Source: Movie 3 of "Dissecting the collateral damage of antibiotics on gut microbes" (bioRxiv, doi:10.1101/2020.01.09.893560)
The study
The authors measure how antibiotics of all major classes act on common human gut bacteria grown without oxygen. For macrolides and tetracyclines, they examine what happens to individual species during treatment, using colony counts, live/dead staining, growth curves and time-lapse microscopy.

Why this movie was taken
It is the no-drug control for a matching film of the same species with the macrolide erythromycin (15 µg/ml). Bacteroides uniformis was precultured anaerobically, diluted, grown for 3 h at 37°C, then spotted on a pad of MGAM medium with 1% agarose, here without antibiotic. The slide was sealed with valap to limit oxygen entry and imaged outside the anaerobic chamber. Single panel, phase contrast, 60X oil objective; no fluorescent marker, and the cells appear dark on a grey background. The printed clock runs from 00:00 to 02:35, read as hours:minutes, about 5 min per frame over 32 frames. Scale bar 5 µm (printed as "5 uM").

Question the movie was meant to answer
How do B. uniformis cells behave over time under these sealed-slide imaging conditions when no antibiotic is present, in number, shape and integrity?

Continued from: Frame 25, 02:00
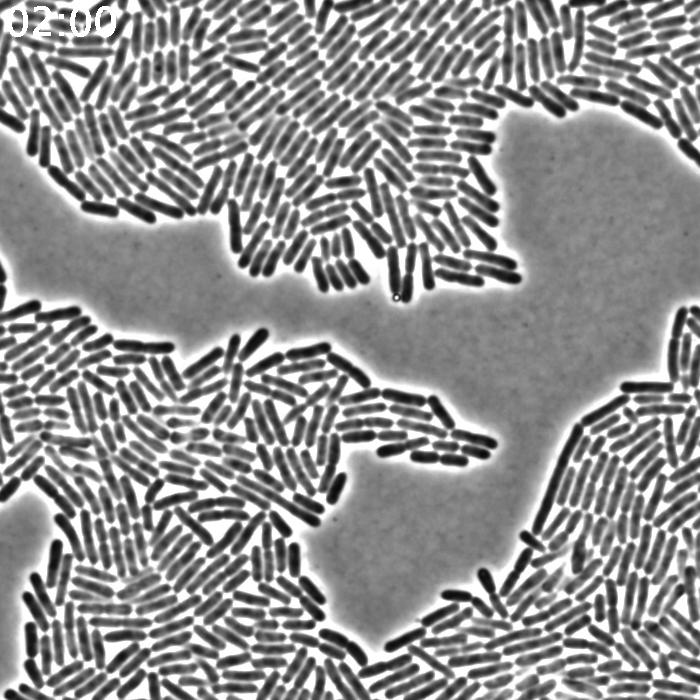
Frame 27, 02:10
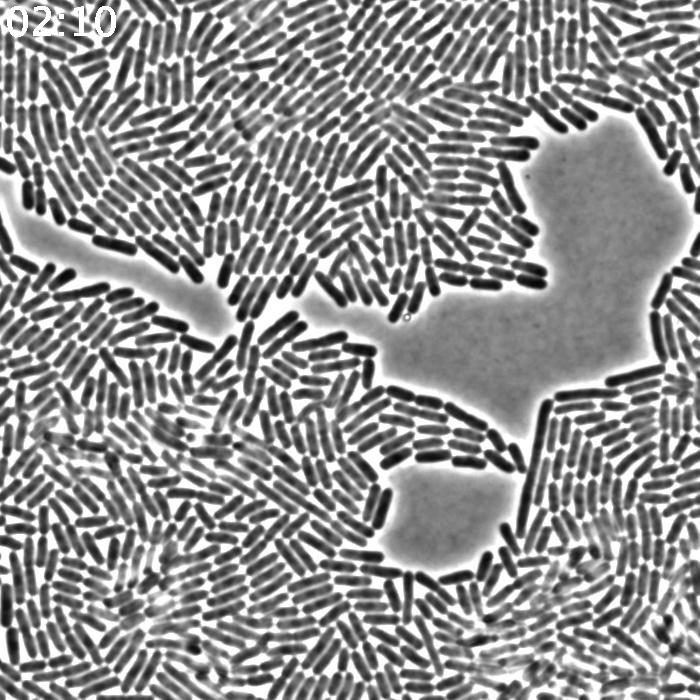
The cells are still growing exponentially at 130 minutes, and with little open surface left their growth goes increasingly upward as well as sideways. By 02:10 the crescent's lower bulge has reached the left-hand colony, and that colony's tip has met the long rod bordering the right-hand colony, sealing off a cell-free pocket. The opening on the lower left has also filled. The fronts probably advance because cells throughout each colony elongate and push the outer rods ahead.

Behind those fronts, the blurred patches widen, especially in the left-hand and lower right sheets, and similar overlap is now faintly visible in the crescent. Small dark spots appear among the crossed rods, probably where cells stack or stand on end. Added density there supports a second layer over lysis, and I see no clear empty outlines.

The longest right-hand rod lengthens by another 15–20% without a clear split, so its septation still lags its wall synthesis.

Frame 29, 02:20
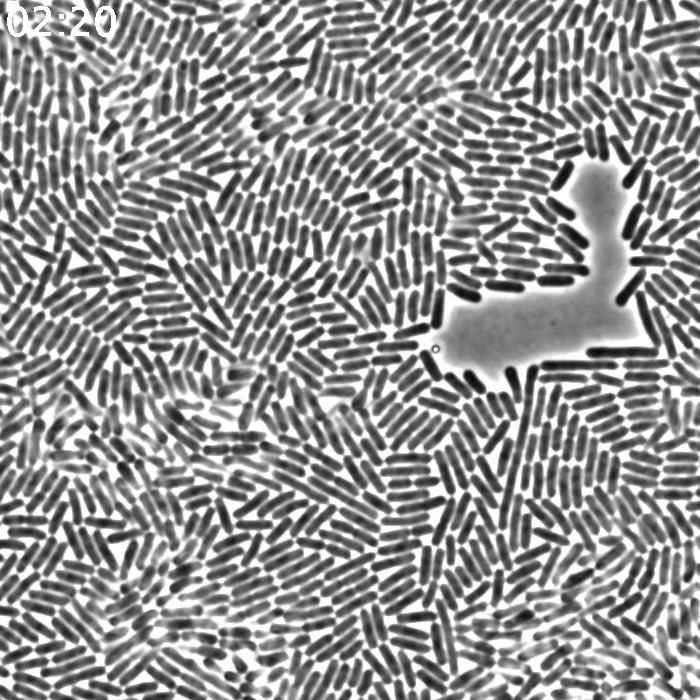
The cells keep filling the pad at 140 minutes, and both remaining enclosed gaps between colonies are now gone. The channel between the crescent and left-hand colony closes by 02:15. The sealed-off pocket shrinks to a small triangle by 02:15 and fills by 02:20, while the last opening falls to roughly a third of its area. This fast closure fits many rods elongating behind each front and adding their pushes together.

Along the opening's lower edge, two long rods each lengthen by about 20% without a clear split, so wall synthesis remains active. Beside them, the lower-left colony's edge rods change from lying along the front to pointing into the gap, probably rotated by pressure from behind.

Crossed, blurred rods and dark spots are now distinct in the crescent too, strengthening the second-layer interpretation. The longest right-hand rod appears another 15–20% longer, still without a clear split. No clear lysis appears, though overlap makes individual cells harder to judge.

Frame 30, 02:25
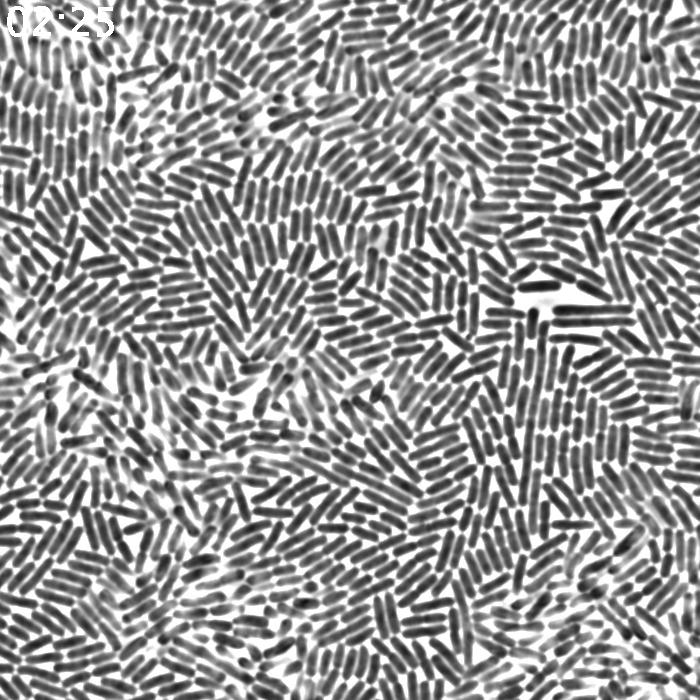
The colony sheet is still expanding at 145 minutes, and its cells now fill almost all of the last opening. That gap covered only about 4% of the field at 02:20. If the 25–30 minute cycle still holds, 5 minutes of growth should add roughly 12–15% biomass, so the surplus must go beyond the field or upward. Rods far down the left side shift toward the opening, suggesting that growth behind the front pushes the sheet in.

The opening's narrow arm closes as its flanking rods meet. The two long edge rods, previously staggered, slide into parallel register beside the remaining slit; each lengthens by about 5–10% without a clear split. The longest right-hand rod also appears longer and still undivided.

In the left-hand sheet, crossing rods multiply and several darker ones lie over fainter neighbours, which strengthens the second-layer reading. Paleness there probably reflects tilt or defocus, since no clear empty outlines appear.

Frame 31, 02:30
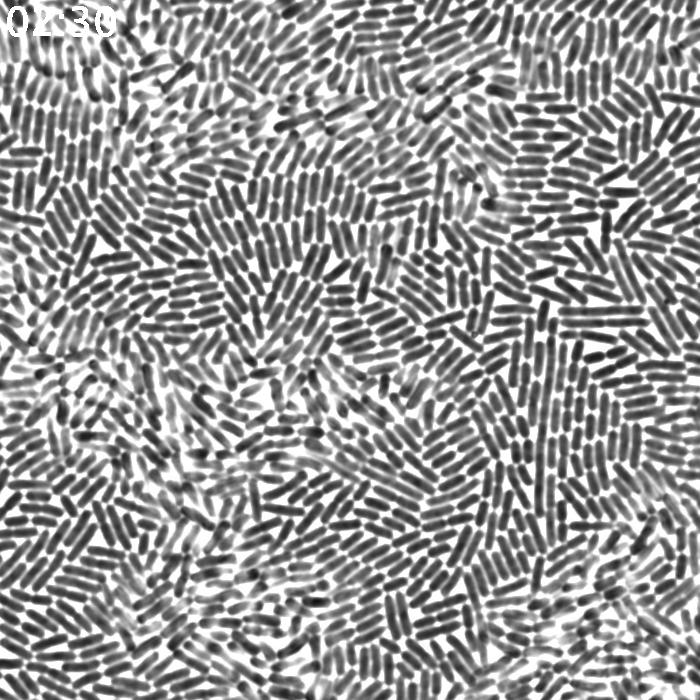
The cells have closed their last opening at 150 minutes, so growth inside the field now has almost no free edge to fill. The remaining slit vanishes within 5 minutes as its bordering rods press together. The two long parallel rods beside it lengthen by about 8–9%, and the lower one now shows a faint midcell waist. Just below them, other rods now look like pairs of short daughters, so crowding has not stopped elongation or septation. Resolved rods are also shorter, with a median near 2 µm against about 2.3–2.5 µm at 02:20. Division may be outrunning elongation, although tilted rods also look shorter from above.

With sideways relief mostly gone, the cells increasingly pile up. Crossed rods and dark spots multiply in the left-hand sheet, and a new cluster appears in the right part of the crescent, where only slight blur was visible before. This is probably a separate buckling site, where compression locally overcomes adhesion to the pad surfaces.

The whole sheet also shifts rightward by roughly 1 µm, nearly evenly across the field, so stage drift is as likely as growth pressure. I see no clear lysed cells, but overlap could hide some.

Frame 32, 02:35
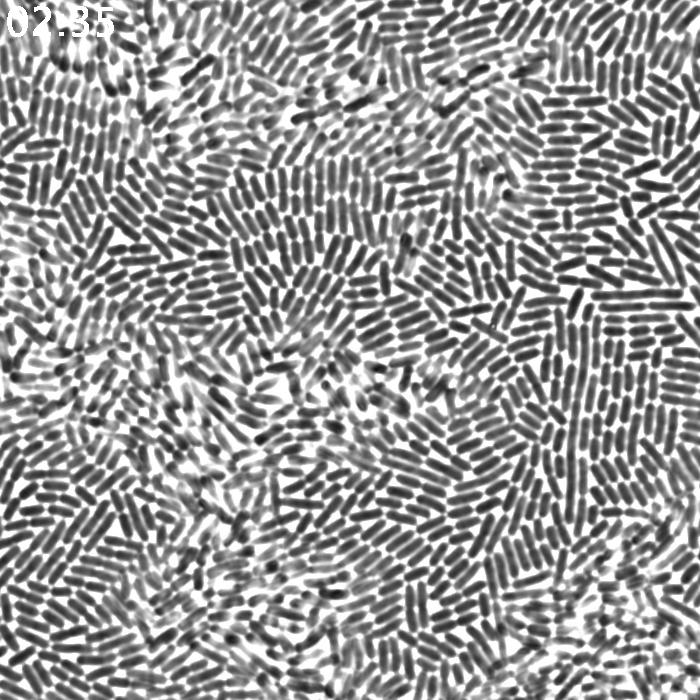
The cells are still growing at 155 minutes, and the full sheet now spreads out of the field and upward. Most of it moves rightward together, which drift could explain, but the upper and middle parts of the right-hand block travel about one and a half to nearly two times as far as the left and centre. That difference points to real expansion, as rods elongate and push their neighbours ahead. Of the two long parallel rods, each about 7–8% longer, the lower has now divided at midcell, so septation continues in the full sheet, while nearby rods in the right-hand block tilt as the packing yields. The longest rod is now about 16 µm end to end without a clear split, though shallow dips along it could hide a septum.

Darker, crossing rods multiply around the centre-left and lower right sheets, probably as more boxed-in cells join a second layer. Resolved rods stay short, with a median near 2 µm.

Across the film, the drug-free cells kept their rod shape and filled the pad, passing through about five to six generations if the 25–30 minute cycle held. Any oxygen that entered did not visibly stop growth or cause clear lysis, although overlap could hide some dead cells. The sealed pad alone would therefore not explain growth arrest or widespread lysis in the erythromycin film.

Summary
*Bacteroides uniformis* rods lengthen by building new cell wall, then septate, usually near midcell. On the drug-free pad this cycle kept running. At 00:00 the cells were single rods or end-to-end pairs at mixed division stages. Many pairs became four cells by about 00:30 and roughly eight by 00:55, a cycle near 25–30 minutes, although some lineages lagged. As daughters elongated, fresh septal junctions buckled and sisters slid side by side, so chains became packed rafts. Neighbouring colonies began to touch from about 00:50 and merged into a sheet between 01:15 and 01:50, while crowded inner rods still divided. From about 01:50–02:00, overlapping rods suggested that compressed cells were entering a second layer. The last opening closed by 02:30, and growth then probably continued upward and beyond the field. Resolved rods shortened, from a median near 2.5 µm at 01:50 to about 2 µm by 02:30, perhaps because division outran elongation or because rods tilted. Cells stayed dark and rod-shaped where they could be resolved. Inner cells that looked pale under crowding often kept dividing, so their paleness was probably optical.

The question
Without antibiotic, most *B. uniformis* cells multiply rapidly, keep their rod shape and stay visibly intact on the sealed slide. The movie answers clearly for number and shape: 00:00, 00:55 and 01:30 show repeated doubling, and 02:10 shows a nearly full field of rods. It answers only partly for integrity. I saw no clear lysis, but phase contrast cannot detect subtle membrane damage, and overlap hides cells by 02:35. It also cannot give reliable late growth rates, because cells leave the field and stack, or measure oxygen. As a control, it makes the sealed pad alone an unlikely cause of arrest or lysis under erythromycin, if mounting was equivalent. It covers only the first 2 h 35 min, though, whereas the erythromycin film runs to 05:00, so later changes there have no matching control frames.

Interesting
1. One central lineage reached two cells at about 00:30, four at 01:10 and eight at 01:50, a steady 40-minute cycle, and a pale lower-right cell never visibly elongated. This may reflect metabolic heterogeneity, damage or dormancy, and such cells might respond differently to erythromycin. I am confident of the slow growth, not its cause. Test: track many lineages with a viability dye, with and without drug.

2. The long cell at 00:00, nearly 8 µm, shed short daughters off-centre, and its descendant was about 11 µm long at 02:10 and about 16 µm at 02:35, unless a faint septum is hidden. Two very short bodies, about 0.9 and 1.35 µm when they separated, grew to about 2 µm within 55 and 35 minutes. Misplaced septa here therefore gave living daughters, not minicells. Division-site control may vary between lineages; the mechanism is unknown. Test: label FtsZ and DNA, using an oxygen-independent tag.

3. Overlap began inside crowded sheets while open space remained (02:10), suggesting that pressure locally beats adhesion. *E. coli* microcolonies under agarose likewise buckle near their centre under compression and friction [PMC4208374]. I am fairly confident of stacking, less of the cause. Test: z-stacks on pads of different stiffness, and capsule mutants.

